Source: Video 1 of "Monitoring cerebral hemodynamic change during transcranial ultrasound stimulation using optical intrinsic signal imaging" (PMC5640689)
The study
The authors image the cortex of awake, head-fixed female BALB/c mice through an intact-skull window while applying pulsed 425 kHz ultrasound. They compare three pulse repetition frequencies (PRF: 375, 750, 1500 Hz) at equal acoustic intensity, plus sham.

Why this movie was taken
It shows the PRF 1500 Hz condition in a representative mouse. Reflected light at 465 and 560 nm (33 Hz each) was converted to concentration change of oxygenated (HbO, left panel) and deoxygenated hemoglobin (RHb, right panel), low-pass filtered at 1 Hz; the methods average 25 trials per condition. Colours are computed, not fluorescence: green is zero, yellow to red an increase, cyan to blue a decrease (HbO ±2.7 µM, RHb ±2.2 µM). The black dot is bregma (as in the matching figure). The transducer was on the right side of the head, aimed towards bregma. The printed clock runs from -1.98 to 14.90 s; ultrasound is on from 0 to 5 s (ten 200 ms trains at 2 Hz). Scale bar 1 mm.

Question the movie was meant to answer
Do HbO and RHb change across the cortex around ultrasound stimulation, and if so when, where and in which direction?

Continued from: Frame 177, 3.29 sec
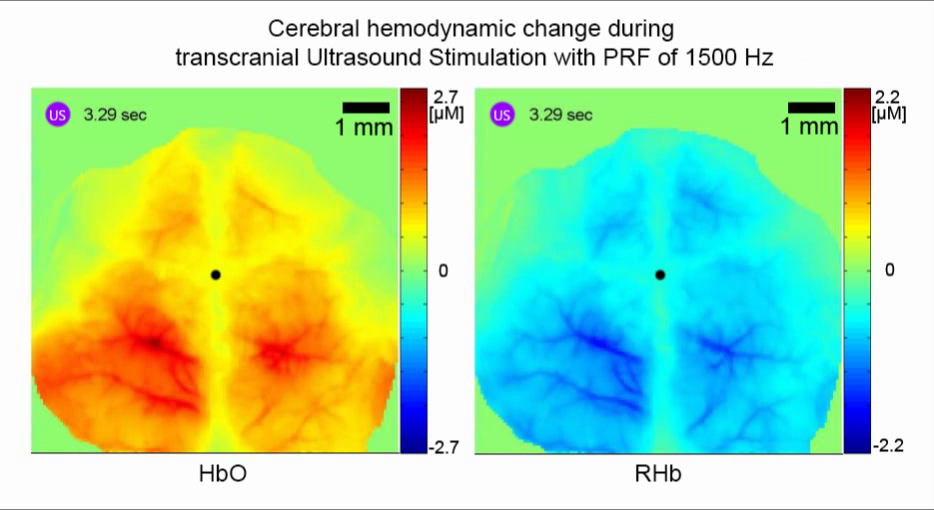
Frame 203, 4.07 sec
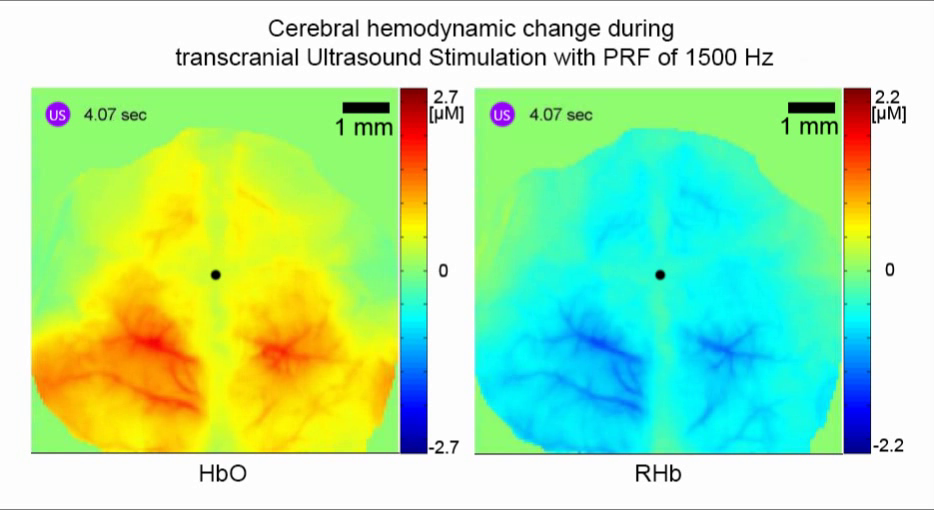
The cortex is giving back its oxygen surplus while ultrasound continues, with volume and oxygenation now falling together. HbO in the far-side core drops from about 2.25 to 1.8 µM, its near-side partner dims similarly, and the frontal patches fade to roughly 0.6-0.8 µM. Lateral cortex at the level of bregma has already lost its whole HbO gain, on both sides. RHb climbs to about -1.3 µM along the main far-side branch and -0.6 µM in much of the tissue. HbO still loses somewhat more than RHb regains, so total hemoglobin is declining, as expected if arterioles keep re-constricting and slower-moving blood gives up more oxygen per pass.

The main branches recover RHb by roughly the same fraction as their surroundings, so they stand out mainly because their change was larger.

The decline is smooth through the eighth train (3.5-3.7 s), and the ninth has only just begun. Repeated trains are not holding the response at its peak, but adapting neural drive and a fading auditory or arousal reaction remain indistinguishable here.

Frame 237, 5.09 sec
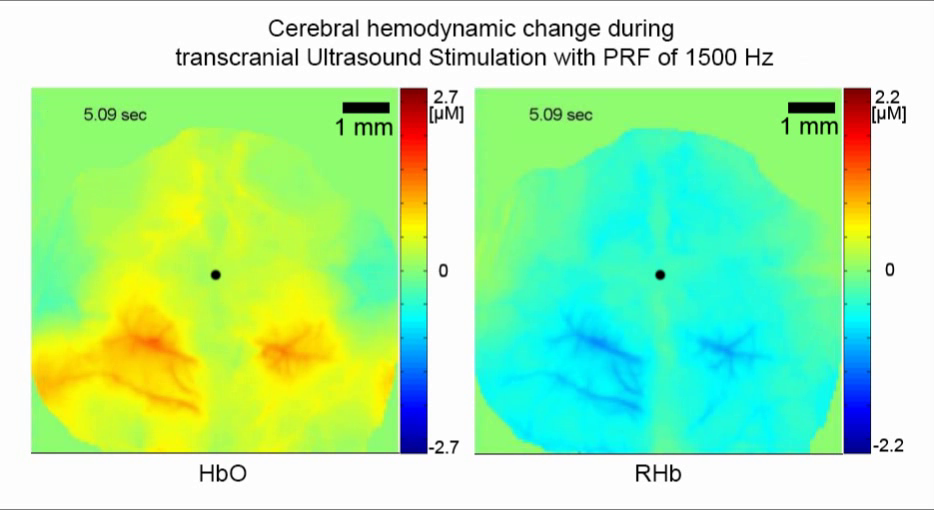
The cortex keeps losing its surplus of oxygenated blood, though a little more slowly than a second earlier, and the end of stimulation (last train 4.5-4.7 s) has so far made no visible break. HbO falls to about 1.3 µM in the far-side core and 0.3-0.5 µM in frontal tissue, while RHb recovers to about -1.0 µM along the main branch and -0.5 µM in much of the tissue.

Around bregma and frontally, the remaining HbO gain is no larger than the RHb deficit, so total hemoglobin is at or slightly below baseline while the blood stays oxygen-rich. Arteriolar volume has probably returned first, with venous oxygenation lagging.

Lateral cortex at the level of bregma now dips below baseline on both sides, reaching roughly -0.2 to -0.4 µM HbO after crossing zero at about 4.0-4.3 s. RHb there is still slightly below baseline, so blood volume has fallen, rather than oxygen use alone increasing. This could be local vasoconstriction, an undershoot or a systemic change, although the sloping skull edge makes it less certain.

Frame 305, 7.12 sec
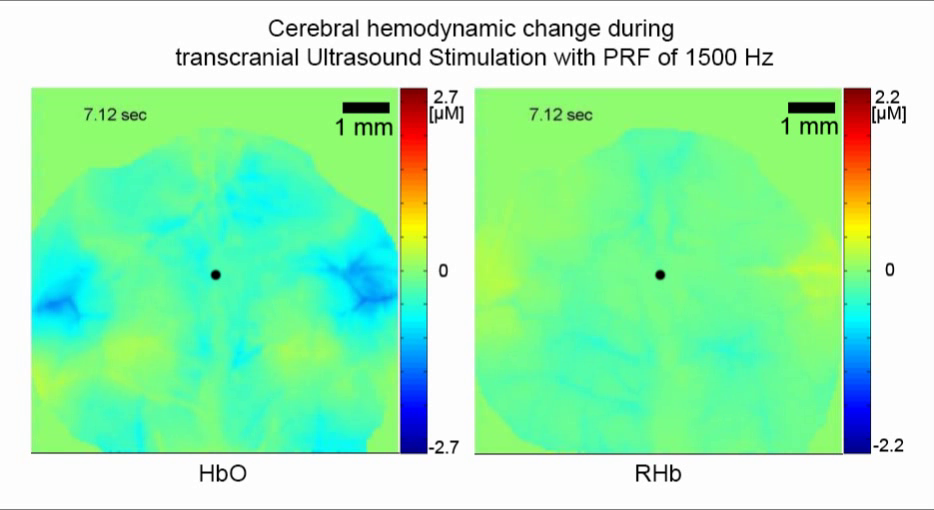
The cortex gives up its remaining oxygen surplus and much of it now falls below its starting blood volume. From about 5.6 s the decline steepens, its rate almost doubling by 6.4 s: the far-side posterior core drops from roughly 1.2 to 0.1 µM HbO, while RHb returns to within 0.1-0.35 µM of baseline over most of the cortex. The steepening begins about 0.9 s after the last train ends, and about 0.6 s after another train would have been due. That is close to the vascular onset delay, so the trains were probably still supporting part of the response, whether directly or through sound or arousal.

The HbO undershoot deepens first in lateral cortex at the level of bregma, then appears frontally, along the midline and in posterior tissue at about 6.0-6.5 s, while the posterior foci are only now reaching zero. Lateral HbO reaches about -1.3 µM along branches on both sides, and RHb there turns only slightly positive (about 0.2 µM) after 6.4 s. The branching pattern and larger HbO loss favour constricting pial arteries, with slower flow later raising extraction, over a surge in oxygen use. Its bilateral spread also fits a systemic fall in pressure or arousal.

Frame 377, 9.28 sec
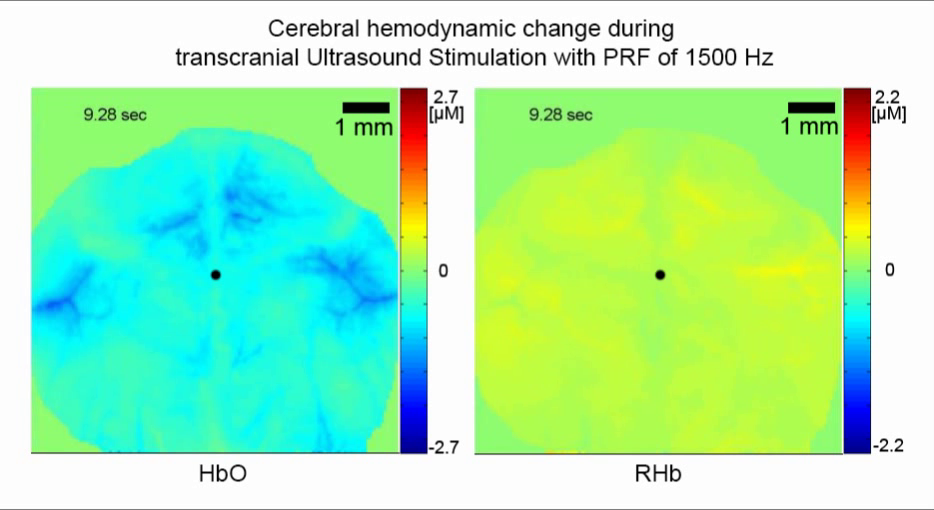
The cortex enters a widespread post-stimulus undershoot, with less blood than at baseline and less oxygen in what remains. The posterior foci lose their last HbO surplus by about 7.2 s, and most tissue settles near -0.6 µM. RHb crosses zero later, at about 7.5-7.9 s, and climbs to roughly +0.2 µM nearly everywhere. Over this interval the further HbO loss and the RHb gain are almost equal, about 0.3 µM each, so total hemoglobin has stopped falling and stays low while the blood deoxygenates. Inflow has probably dropped below its resting level, letting tissue extract more oxygen per pass; with volume steady, a lingering rise in consumption could also contribute.

The HbO deficit is sharpest in vessel trees: the lateral branches hold near -1.3 to -1.4 µM, while medial frontal branches ahead of bregma deepen steadily to about -1.2 µM. Their layout suggests middle and anterior cerebral artery branches. The lateral trees hardly stood out during the rise and gain little extra RHb now, which favours pial arterial constriction there. RHb rises most along a near-side lateral streak and frontal branches that lost it earlier, probably veins. In mouse whisker cortex, removing type-I nNOS interneurons abolishes the post-stimulus undershoot (PMC12604857), so active constriction is plausible, but falling arousal or blood pressure could also reach both sides.

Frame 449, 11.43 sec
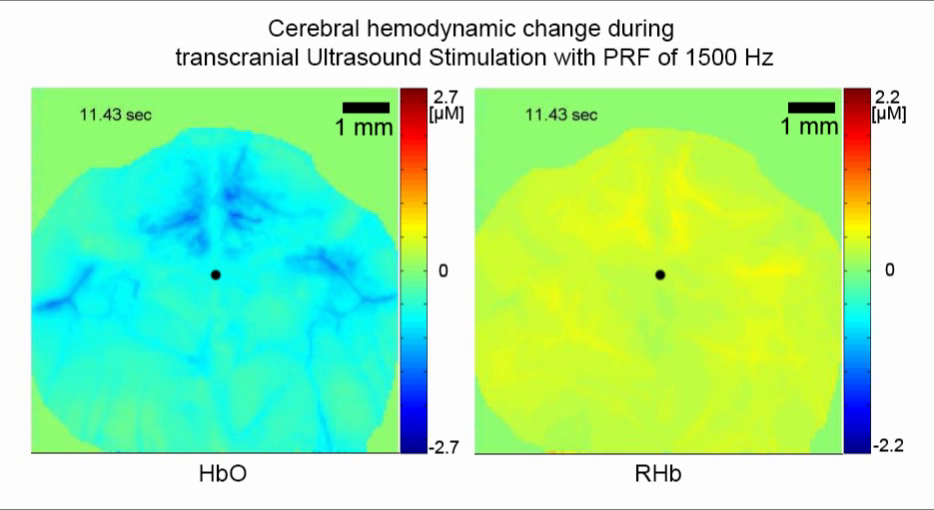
The cortex stays in its undershoot, but the deficit shifts from lateral vessels toward the frontal midline territory. Most tissue dips to nearly -0.7 µM HbO at about 10.5 s and is back near -0.6 µM, while RHb edges up to about +0.3 µM, so reduced inflow and higher extraction per pass probably persist more than six seconds after the last train. The medial frontal branches deepen to about -1.4 µM HbO by roughly 10.7 s, then level off. The lateral trees begin to recover, to about -1.2 µM, with the surrounding tissue clearing first and leaving thinner trunks. Probably the middle cerebral territory is relaxing while the anterior one has only just stopped constricting; this staggered timing is hard to explain by a blood-pressure fall alone.

RHb now reaches about +0.45 µM along several frontal branches and a near-side lateral one. These streaks largely coincide with vessels that lost RHb during the rise, so slower venous or capillary blood probably contributes alongside the arterial change. The far-side lateral trunk still lacks a matching RHb rise, keeping arterial constriction likely there. Fine posterior branches also emerge with slight HbO loss.

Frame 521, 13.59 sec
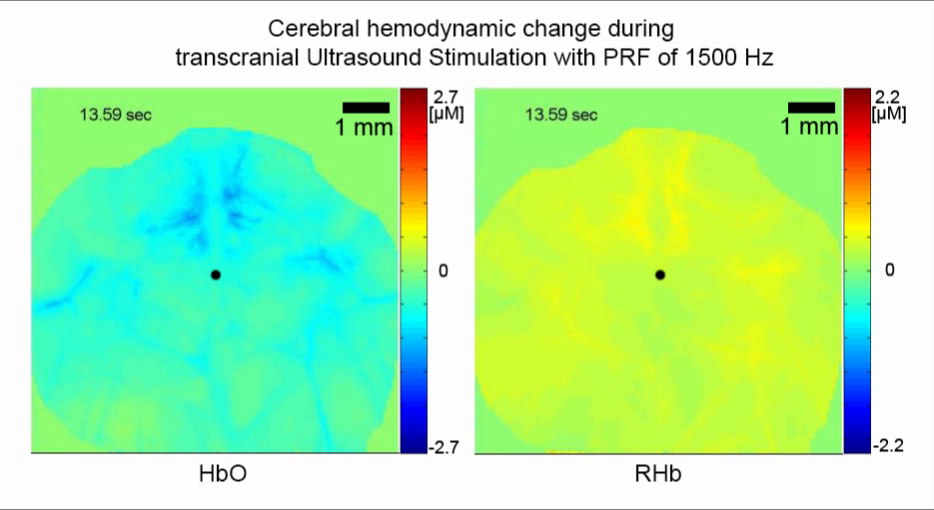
The cortex is slowly refilling with blood, but oxygenation has not yet recovered. HbO rises from about -0.6 to -0.5 µM across most tissue, mostly before 12.3 s, then nearly pauses until about 13 s. RHb stays near +0.25 to +0.3 µM with only small wavering. The HbO gain without much RHb loss means total hemoglobin is moving back toward baseline. Arterioles are probably relaxing from their post-stimulus constriction, with capillary and venous washout lagging as it did at onset. Persistently raised oxygen use could also hold RHb up.

The medial frontal branches now join the recovery, easing to about -1.2 µM HbO, and the lateral trees reach roughly -0.9 µM, their finer branches fading first. The territories therefore differ in timing but share the same course, including the pause, which makes a common systemic influence or slow vasomotion more plausible than I implied. RHb remains highest, near +0.45 µM, in paired strips flanking the frontal midline and along the near-side lateral branch, where slow-moving venous or capillary blood probably persists. Almost nine seconds after the last train, the cortex is still not at baseline.

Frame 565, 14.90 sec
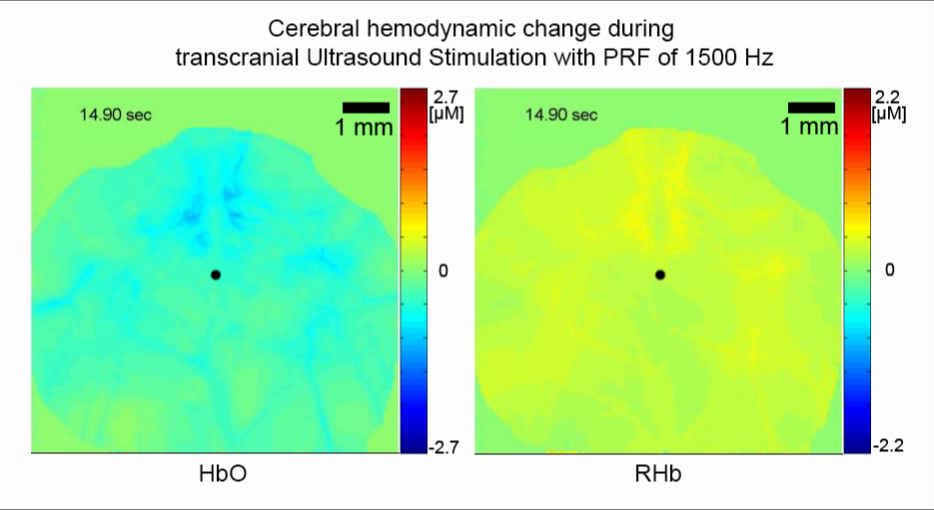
The pial vessels keep refilling, and the surrounding tissue recovers with them after its pause. HbO in the medial frontal branches eases smoothly to about -1.0 µM and in the lateral trees to about -0.7 to -0.8 µM, and most tissue rises from about -0.5 to -0.4 µM. RHb barely changes at about +0.2 to +0.25 µM, still highest beside the frontal midline and along the near-side lateral branch. Arterioles and surface arteries are probably relaxing, while capillary and venous blood remains under-oxygenated because flow is still low, oxygen use is still raised, or both.

The recording ends with the cortex below baseline about ten seconds after the last train. Over the whole movie, blood oxygenation clearly changes around stimulation: a bilateral HbO rise and RHb fall, strongest medially behind bregma, peaks at about 2-2.5 s, then reverses into a long undershoot. This shows a vascular response time-locked to the stimulation period. Without the sham comparison or neural recordings, it cannot separate direct activation from hearing, arousal or blood pressure.

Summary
Pial arteries and penetrating arterioles supply the awake mouse cortex, and its veins drain largely to the midline sinus. When arterioles relax, inflow normally exceeds oxygen use, so HbO rises and RHb is washed out.

Before ultrasound, a weak bilateral HbO excess subsided to baseline. HbO then rose from about 0.3 s and RHb fell from about 0.5-0.6 s, in both hemispheres and most strongly in medial cortex behind bregma, probably parietal and medial somatosensory. By 1.73 s, the far-side focus had reached about +2.4 µM HbO and -1.4 µM RHb. Total hemoglobin peaked first (about 1.5-1.8 s), then HbO (about 2.0-2.2 s, but 1.7 s laterally), then RHb loss (about 2.5 s), suggesting arteriolar filling followed by capillary and venous washout.

The response waned during stimulation, lateral cortex falling below baseline from about 4 s, then fell faster from about 5.6 s. Volume reached its low by about 7.4 s; over the next two seconds the blood deoxygenated at nearly constant volume, leaving low HbO and raised RHb, probably because inflow had dropped below rest. Vessels and tissue partly refilled from about 11 s, but at 14.90 s the cortex remained below baseline.

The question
Yes: HbO and RHb change across most of the visible cortex, in opposite directions. HbO rises and RHb falls within the first second (0.95 s), strengthen by 1.73 s, peak at about 2-2.5 s and are waning by 5.09 s. Both then reverse into a long undershoot, still present at 14.90 s. The rise is bilateral, strongest behind bregma on the side opposite the transducer; the undershoot is deepest in lateral and medial frontal vessels.

The movie answers when, where and in which direction clearly for this mouse and condition. It does not show the cause: without sham or neural recordings, direct activation, hearing, arousal and blood pressure remain possible. Bilateral activity through the ear is known in hearing rodents, and some off-target activity persists in deafened mice at higher pressure (PMC10690554).

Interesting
1. The response wanes while trains continue, yet falls faster once they stop. Neural drive may adapt, or a startle or arousal reaction to onset may fade, with a smaller part sustained by the trains. The waning is clear; its cause is not. Record neurons, pupil and movement in hearing and deafened mice, and vary train number.

2. Rise and undershoot favour different vessels: posterior medial branches dominate at 1.73 s, lateral and medial frontal branches after 7 s. The lateral trees barely stand out during the rise, and may be arteries that constrict actively. Type-I nNOS interneurons are a candidate source, since removing them abolishes the undershoot in whisker cortex (PMC12604857). The spatial difference is clear; vessel identity and mechanism are tentative. Two-photon diameter and flow imaging, blood-pressure recording and ablation of these interneurons would test this.

3. Late on, HbO partly recovers while RHb stays near +0.25 µM. Flow may still be low, or oxygen use raised. The mismatch is moderately certain, as it is small and depends on two-wavelength unmixing. Adding laser speckle flow imaging and tissue oxygen measurements would allow oxygen consumption to be estimated, with sham trials checking for baseline drift.

